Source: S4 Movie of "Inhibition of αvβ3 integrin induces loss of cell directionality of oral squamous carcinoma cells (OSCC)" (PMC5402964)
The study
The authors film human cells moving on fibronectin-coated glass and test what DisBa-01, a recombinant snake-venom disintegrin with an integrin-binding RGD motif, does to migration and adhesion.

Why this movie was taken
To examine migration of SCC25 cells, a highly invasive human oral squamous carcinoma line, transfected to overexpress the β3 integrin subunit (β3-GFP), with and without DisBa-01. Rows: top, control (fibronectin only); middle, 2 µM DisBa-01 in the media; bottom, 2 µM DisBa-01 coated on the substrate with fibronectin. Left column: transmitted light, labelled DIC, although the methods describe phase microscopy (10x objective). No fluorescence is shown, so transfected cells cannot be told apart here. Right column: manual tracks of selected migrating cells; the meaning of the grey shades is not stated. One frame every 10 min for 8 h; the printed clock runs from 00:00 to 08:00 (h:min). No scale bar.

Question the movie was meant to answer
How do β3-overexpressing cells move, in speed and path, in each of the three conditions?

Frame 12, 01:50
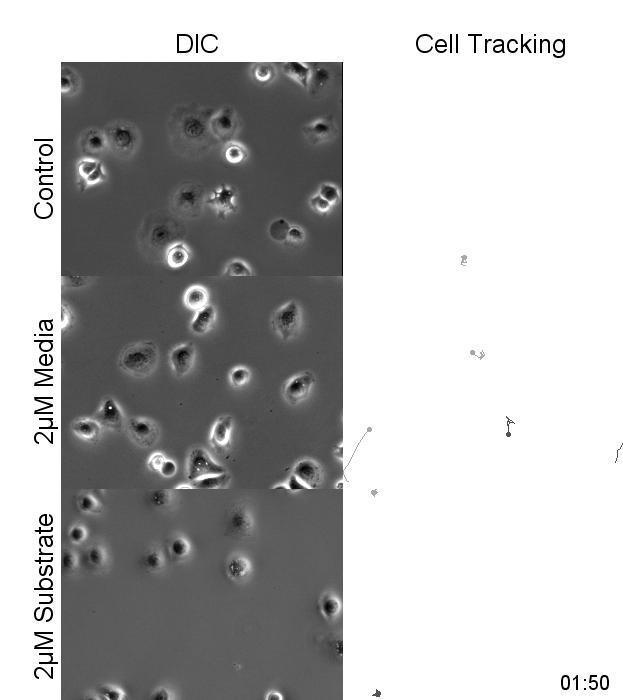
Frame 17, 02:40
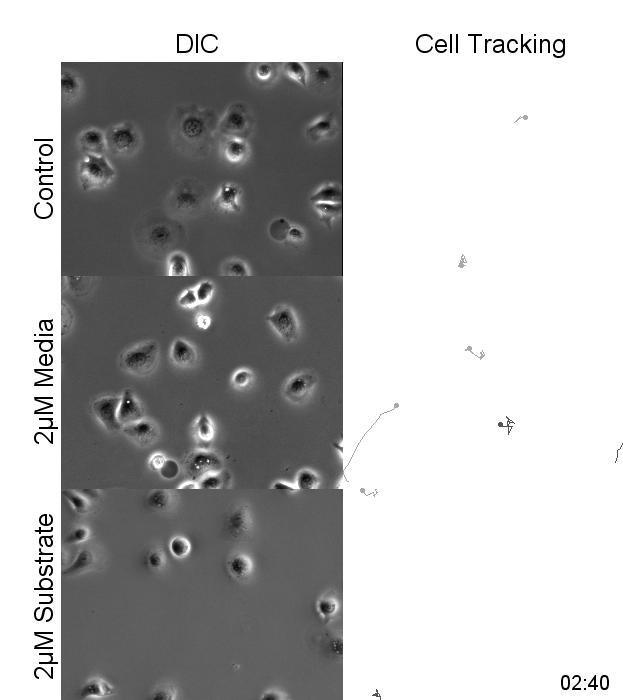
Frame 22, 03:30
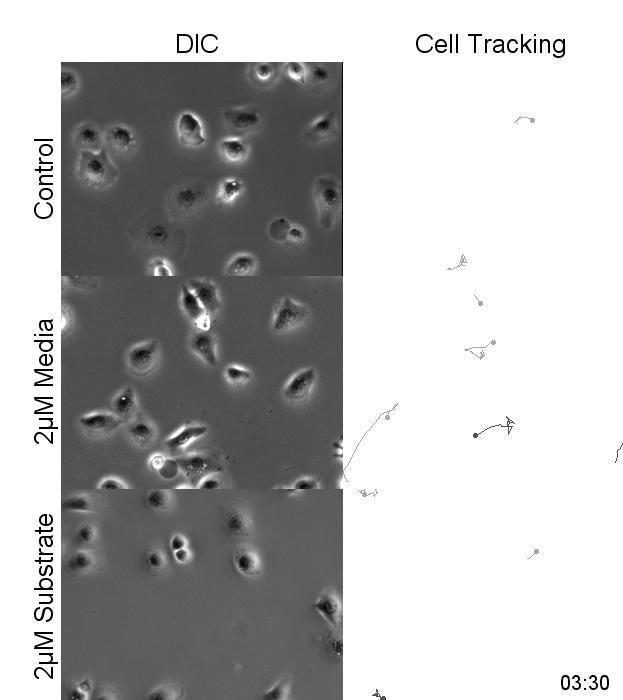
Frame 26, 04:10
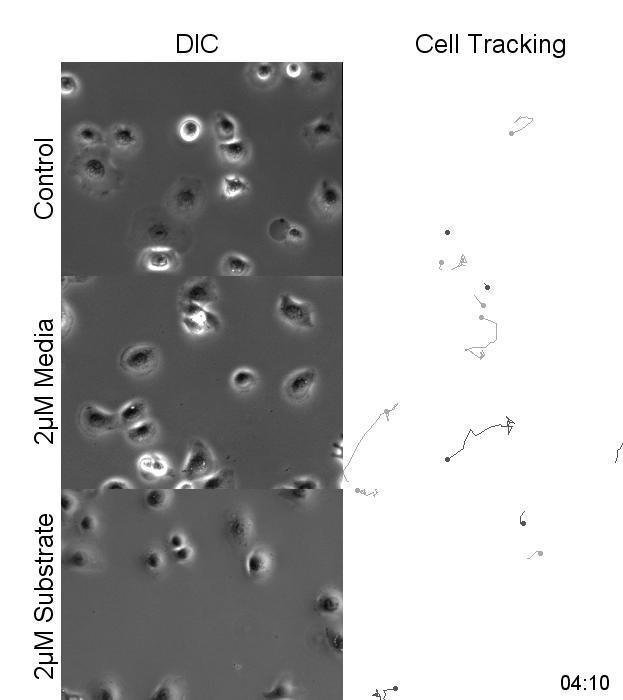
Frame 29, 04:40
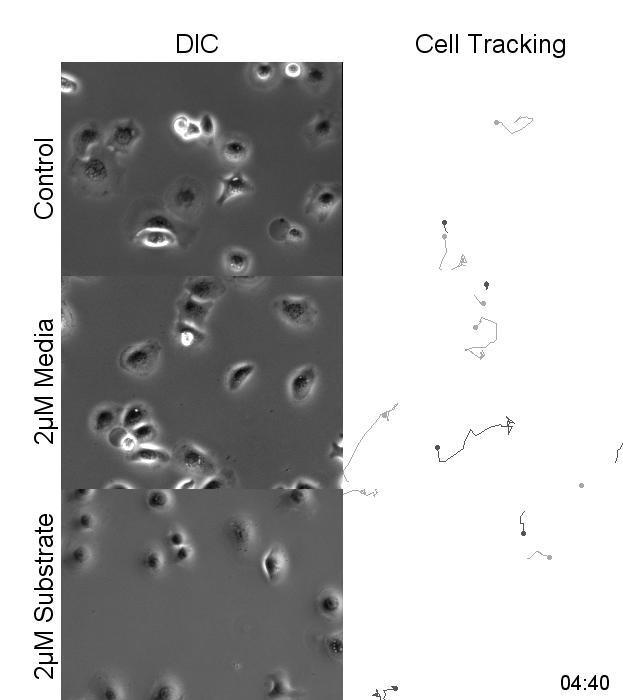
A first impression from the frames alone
Cleaved sisters repeatedly return to one outline, except in the one soluble-drug division. In the frames, all three control cleavages and the coated-drug one pass from two bodies with a bright cleft to one outline, by 02:30, 03:00, 06:20 and about 05:10. The 04:30 pair ends with two dark centres side by side under one lamella. The only soluble-drug pair stays two distinct cells that crawl. Abscission is known to depend partly on integrin traction and trafficking, so late furrow regression could feed the large, flat, slow, probably binucleate cells seen in control. That link, and any protection by soluble drug, is inference. Two of four control pairs in the companion movie also rejoined, so the line itself may be prone to it.

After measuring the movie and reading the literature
Dividing cancer cells appear to rejoin their sisters
In this movie four of the five oral cancer cell divisions that could be scored pinched in two and then appeared to merge again 80 to 110 minutes later, probably because the final cut between daughters failed, but there are too few divisions to say anything about the drug.

The first reader's observation holds, in small numbers. In this film of SCC25 cells transfected with beta3 integrin, four of the five divisions I could score pass from two bodies to one outline. In control, a cell at the left cleaves at 01:00, keeps a bright cleft for over an hour, and at 02:20 becomes one cell that spreads very flat and stays single to the end. A pair on the right edge does the same by 03:00, but the edge makes it the weakest case. A central pair cleaves at 04:30; at 06:20 two touching dark centres lie in one lamella and remain so for 100 minutes. On coated drug a pair cleaves at 03:20 and merges at 05:10, then rounds and blebs at 06:30. The single soluble-drug pair stays two cells. Cleft brightness falls to about zero in the four mergers and stays high in four companion pairs that remain apart; the measure is imperfect, with transient dips in the central pair and lost tracking in three others.

The best explanation is late failure of cytokinesis. Two bodies becoming one outline is seen; shared cytoplasm, two nuclei and cause are untested, since there is no membrane or DNA label. A companion pair looked single for over an hour and then parted, so some doubt must remain.

Protection by soluble drug is not supported. It rests on one division, a coated-drug pair merged, and in untransfected cells six of eight control pairs and all six drug pairs stayed apart. The stronger contrast is between films: 4 of 5 merge in the transfected one, 2 of 14 in the untransfected (p = 0.017; p = 0.08 if one case is lost). Beta3, transfection stress and field variation cannot be separated: there is no empty-vector film, transfected cells are unmarked, and I was not blinded.

The paper measures migration and adhesion and does not mention division. Fig 1 and Fig 5 plot neither division nor nuclear number, and the cells in Fig 5C carry no DNA stain. Daughters that fuse when integrin adhesion is impaired are known, most closely in alpha5-depleted carcinoma cells on fibronectin (PMC3742740) and in fibroblasts on soft gels (PMC4571092). What remains new is only the setting: beta3-transfected oral carcinoma cells. It is a new case of a known kind. Its use is as a caution: a speed rescue scored in such films may include newly binucleate cells. A DNA and membrane label with an empty-vector control would settle it.

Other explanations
1. Separate but overlapping sisters (about 20%; more for C2 and S2 A/B). For: phase cannot show a membrane; the S2 pair that looked single and then parted. Against: C1 single for 340 min; C3 two centres in one lamella with no cleft for 100 min.
2. A habit of the line or culture, not beta3 (about 40% as the cause). For: 2 of 8 untransfected S2 controls merge; 2 ug/ml fibronectin, serum-free medium, imaging 1 h after plating. Against: 4/5 in S4 against 2/14 in S2, p = 0.017; p = 0.08 if one S4 case is lost; one field per condition.
3. Transfection stress (about 30% as a contributor). For: S4 transfected, S2 not. Against: no empty-vector movie, cannot be separated from beta3; no precedent found in one search.
4. Soluble DisBa-01 protects (under 10%). For: 0 of 3 soluble pairs merge over both movies. Against: 0 of 4 coated and 6 of 8 control pairs in S2 also stay apart, so staying apart is usual.
5. One sister left or died (about 5%; more for C2). Against: no debris or departing body in C1, C3, Sub1.

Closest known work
PMC3742740 (opened) is nearest: NCI-H460 carcinoma cells on fibronectin, daughters fuse in telophase when alpha5 integrin is depleted. Same event and matrix; there an integrin is removed, here beta3 is added and endogenous beta1 is said to be very limited.
PMC4571092 (opened): fibroblasts on soft fibronectin gels form bridges, then daughters fuse; about 23% binucleate; beta1 knockdown about 26%. Same visual sequence; different cell and cause.
PMC5058720 (opened): BJ fibroblasts need adhesion through FAK-Src for abscission.
PMC6702736 (abstract only): some detached BJ cells become binucleate.
PMC5438690 (abstract only): more binucleate tumour cells in spheroids.
Pellinen 2008 (Rab21 and integrin traffic): seen only as a citation.
What is left as new: the event in beta3-transfected SCC25, 4 of 5 divisions. No paper found on beta3 overexpression, DisBa-01 or SCC25 and failed cytokinesis.

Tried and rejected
Overlap or edge artefact as the main reading for C1, C3, Sub1: rejected on cleft brightness, persistence and body count; not rejected for C2. A drug effect: rejected for want of numbers. Extra soluble-drug divisions in S4: the paired bodies at lower left from f8 are a bright round cell with a growing dark bleb, not a division; right-edge cells not scorable. S2 coated pair at (135,140): looked single at f17-25, two again by f29, counted as separated. S2 pairs cleaving too late were left out (under 110 min follow-up). First S2 denominator (12) was wrong; corrected to 14 in a check. Fig 5C searched for binucleate cells: no DNA stain, uninformative.

